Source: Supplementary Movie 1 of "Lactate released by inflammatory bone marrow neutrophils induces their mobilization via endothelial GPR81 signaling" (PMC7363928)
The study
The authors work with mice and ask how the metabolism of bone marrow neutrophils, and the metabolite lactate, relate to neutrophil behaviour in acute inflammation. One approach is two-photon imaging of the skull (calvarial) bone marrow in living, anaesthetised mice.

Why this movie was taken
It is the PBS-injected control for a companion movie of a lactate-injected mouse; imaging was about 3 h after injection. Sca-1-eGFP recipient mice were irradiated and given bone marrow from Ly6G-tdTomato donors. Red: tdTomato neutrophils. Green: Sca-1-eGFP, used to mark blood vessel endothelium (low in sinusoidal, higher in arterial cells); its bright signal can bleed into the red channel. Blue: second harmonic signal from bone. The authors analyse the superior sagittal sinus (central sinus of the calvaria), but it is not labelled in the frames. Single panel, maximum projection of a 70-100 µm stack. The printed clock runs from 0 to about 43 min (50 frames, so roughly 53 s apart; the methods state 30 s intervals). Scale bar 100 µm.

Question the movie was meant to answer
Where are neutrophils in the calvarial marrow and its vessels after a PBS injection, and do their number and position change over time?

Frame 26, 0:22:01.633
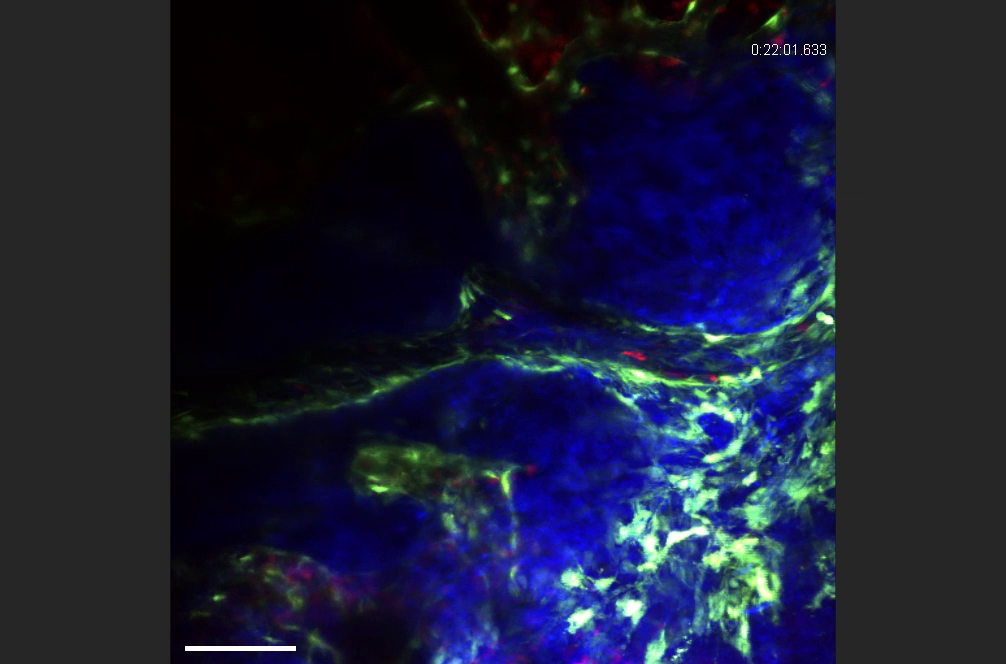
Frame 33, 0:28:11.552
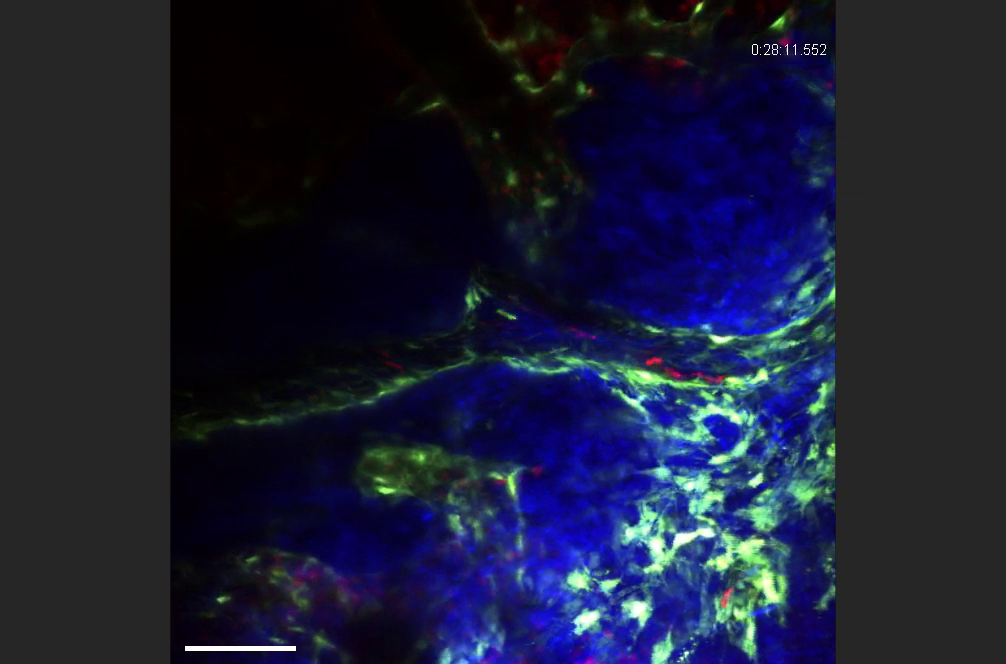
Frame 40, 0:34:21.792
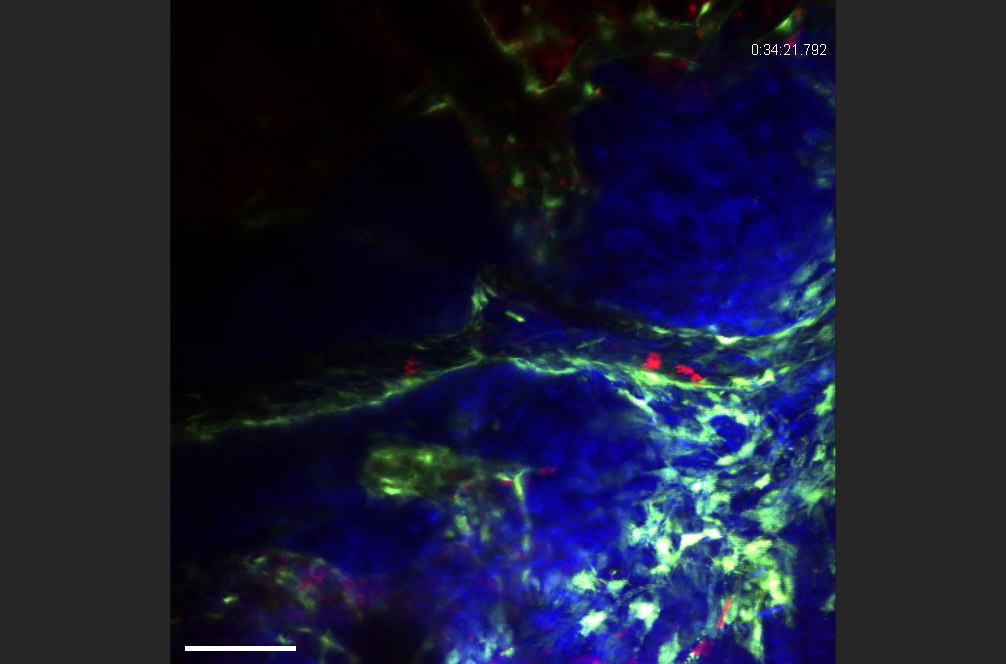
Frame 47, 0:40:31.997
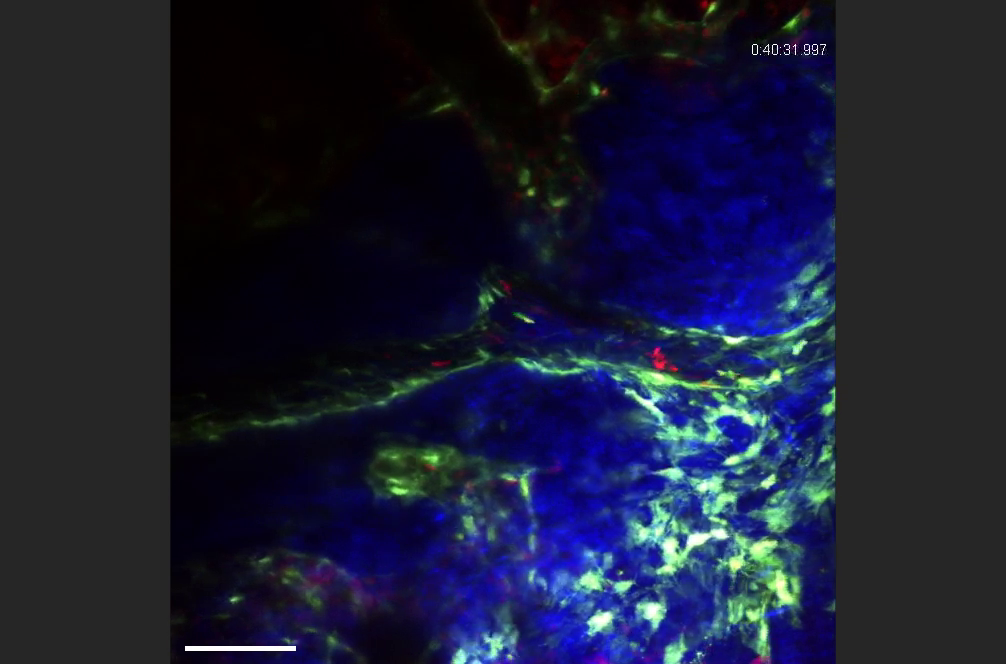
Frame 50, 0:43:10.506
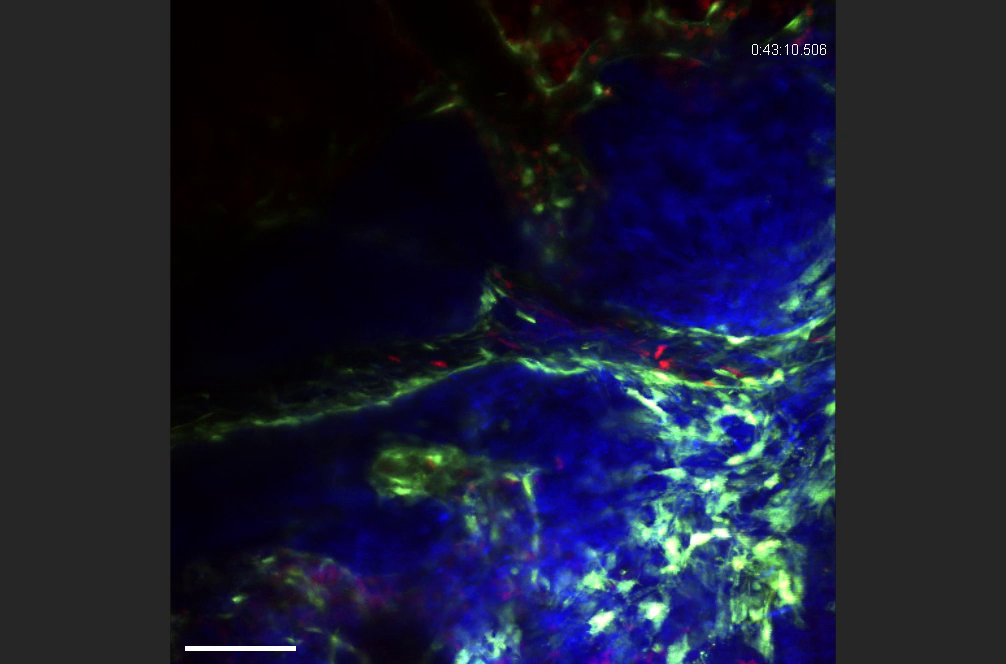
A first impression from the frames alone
Neutrophils converge from both sides on one short stretch of channel wall without any inflammatory stimulus. Seen: one Ly6G-tdTomato cell slows at the wall, a trailing cell crawls up the channel and joins it by about frame 37, and cells on the far side shift back toward it (frames 38-45). Two compact touching bodies remain at frame 50. Movement in opposite directions on the same stretch is hard to explain by flow or by drift of the whole field. Inference: a shared adhesive patch, a short-range cell-to-cell attractant, or a local exit site. This happens in the PBS control, so small clusters may be part of baseline traffic, or a reaction to irradiation, surgery or laser exposure. The cell number is small and the projection could superimpose cells at different depths.

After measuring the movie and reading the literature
Crawling neutrophils halt beside a parked neutrophil
In one film of a control mouse's skull sinus, three white blood cells crawling in from two directions stopped beside one that had already parked, but a fourth meeting did not hold, and chance pausing on a shared path could explain it.

Few neutrophils are visible in the sinus of this PBS-injected mouse, so single cells can be followed. The first reader said that cells gather from both sides on one stretch of wall. The movement is real; why they stop is untested, because there are no z-stacks, plasma dye, blocking experiments or second PBS film to use.

The field slides by about 64 pixels. I registered it on the green wall and followed the red bodies. Cell A crawls at about 8 µm/min, rests for about ten frames, crawls on, and parks 35 µm further along from frame 27. Cell C follows its path at about 13 µm/min and stops against it at frames 36-37. From the other side D crawls back at up to about 5 µm/min and abuts the group by frames 43-44. These opposite movements are neither drift nor passive flow. Free cells in sinus blood would move far faster (established knowledge), so these are probably attached.

An earlier meeting was missed: cell B reached A at its first resting place in frames 17-18, and by frame 22 one body was left. So 3 of 3 arrivals at A stopped, at two places.

Several measurements go against a stop signal. Rechecking checks, D first touched another cell, E, in frames 38-40 and then moved away, so 3 of 4 contacts held. E halted alone, 18 µm short, and faded at the wall, through exit or change of depth. A parked twice with no partner. B's meeting was brief, and the later group shrank. C did not park at A's old resting place but slowed there for a frame, so a fixed sticky site is weakened rather than excluded. With the D-E contact included, chance gives three or more of four with probability about 0.03-0.53 depending on assumptions (hand calculation, using the model of). Independent pausing on a narrow path is therefore my first choice. The projection hides depth, and apparent compression key frames every 12 frames blur timing.

The lactate film is too crowded to test this. The paper outlines this channel as the superior sagittal sinus and plots total neutrophil volume for 30 minutes, before most of the event; the passages read do not mention crawling or meetings.

Stop-start luminal crawling, exit hotspots and a first neutrophil aiding a second are known, mainly under stimulation. What remains is one small example in a PBS-treated sinus, where irradiation, surgery or laser may still have acted as a stimulus.

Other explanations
1. Contact-linked stopping beside a parked cell (25%). For: 3 of 3 arrivals at A stopped, at two places 35 µm apart. Against: D left E after contact, so 3 of 4 overall; the same cell A accounts for all three. Chance model: a check gave 0.007-0.23 for 3 of 3, but it omitted the D-E contact and E's lone stop. Recalculated by hand with the same formula, at least 3 of 4 comes out at about 0.03-0.20 (three lone stops set the rate) or 0.12-0.53 (all six stops). The event was also chosen after being seen.
2. Fixed adhesive patch or exit site (20%). For: brightest Sca-1 wall spot lies just below x = 640; E faded into the wall in frames 42-46, as an exit or a change of depth would look; C slowed to 7 px per frame near 603, A's earlier resting place. Against: A and B met 35 µm away; C did not park there; no cell is seen to emerge.
3. Diffusible attractant or swarming (10%). For: C, D and E all move towards A. Against: no speeding up near the group, E stopped 18 µm short, no growth after frame 46, D's and E's start does not clearly follow C's arrival.
4. Drift, bleed-through, display. Rejected for the movement; compression still blurs timing and faint bodies.
5. Superposition at different depths in a 70-100 µm projection. Not excluded; it would turn contacts into apparent contacts.
6. Irradiation, surgery, anaesthesia or laser as hidden stimulus. Not testable here.

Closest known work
Nearest: PMC4007766 (opened): intravital imaging of venules; luminal neutrophils crawl continuously or stop-start, mostly with or across flow, few against. Same: slow crawling with pauses. Differs: mainly IL-1β-stimulated venules, no meetings in the passages read. What is left as new: one filmed example, in a PBS-treated sagittal sinus, of crawlers from two directions stopping by a parked cell.
PMC6456621 (opened): two-photon hotspots where at least three neutrophils cross at one site. Differs: stimulated vessels, seen exits.
PMC10407253 (opened): a first adherent neutrophil raises adhesion of a second through endothelial JNK1-MARCKSL1; notes neutrophils bind adherent neutrophils by L-selectin. Differs: TNF-treated cultured endothelium, cells arriving by flow.
PMC7372224 (opened): LTB4 and calcium-driven swarms at wounds in zebrafish. Differs: injury, large clusters.
PMC7683517 (opened): review; homeostatic mobilisation from marrow is rarely caught on film.
PMC8202015 (opened): crawling or sliding in stimulated cremaster; skull marrow imaged.
PMC10503216 (abstract only): hotspots and crawling against flow.
Ten searches at most, openly licensed papers only; absence is not proof.

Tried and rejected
Drift as cause: rejected after registration. Bleed-through: static green constant while red moves. General brightening: no matching step in bone or network. My own D track (703 to 655) in a check: rejected on rechecking checks, since it probably joins two cells. My earlier claim that C crossed 606 unhindered: narrowed, since C advanced only 7 px in frame 34-35 (596 to 603) and its faint part lay at 608 in frame 36. A check chance model: incomplete, redone by hand with the D-E contact and E's stop. Structure-tensor analysis of Movie 2: right signs on known Movie 1 movers but speeds too low (2.7 against about 8; -1.5 against about -5), so not used. Movie 2 kymograph and close-up: cells not separable. A check montage missed the sinus; ignored. A check failed, rerun as a check.

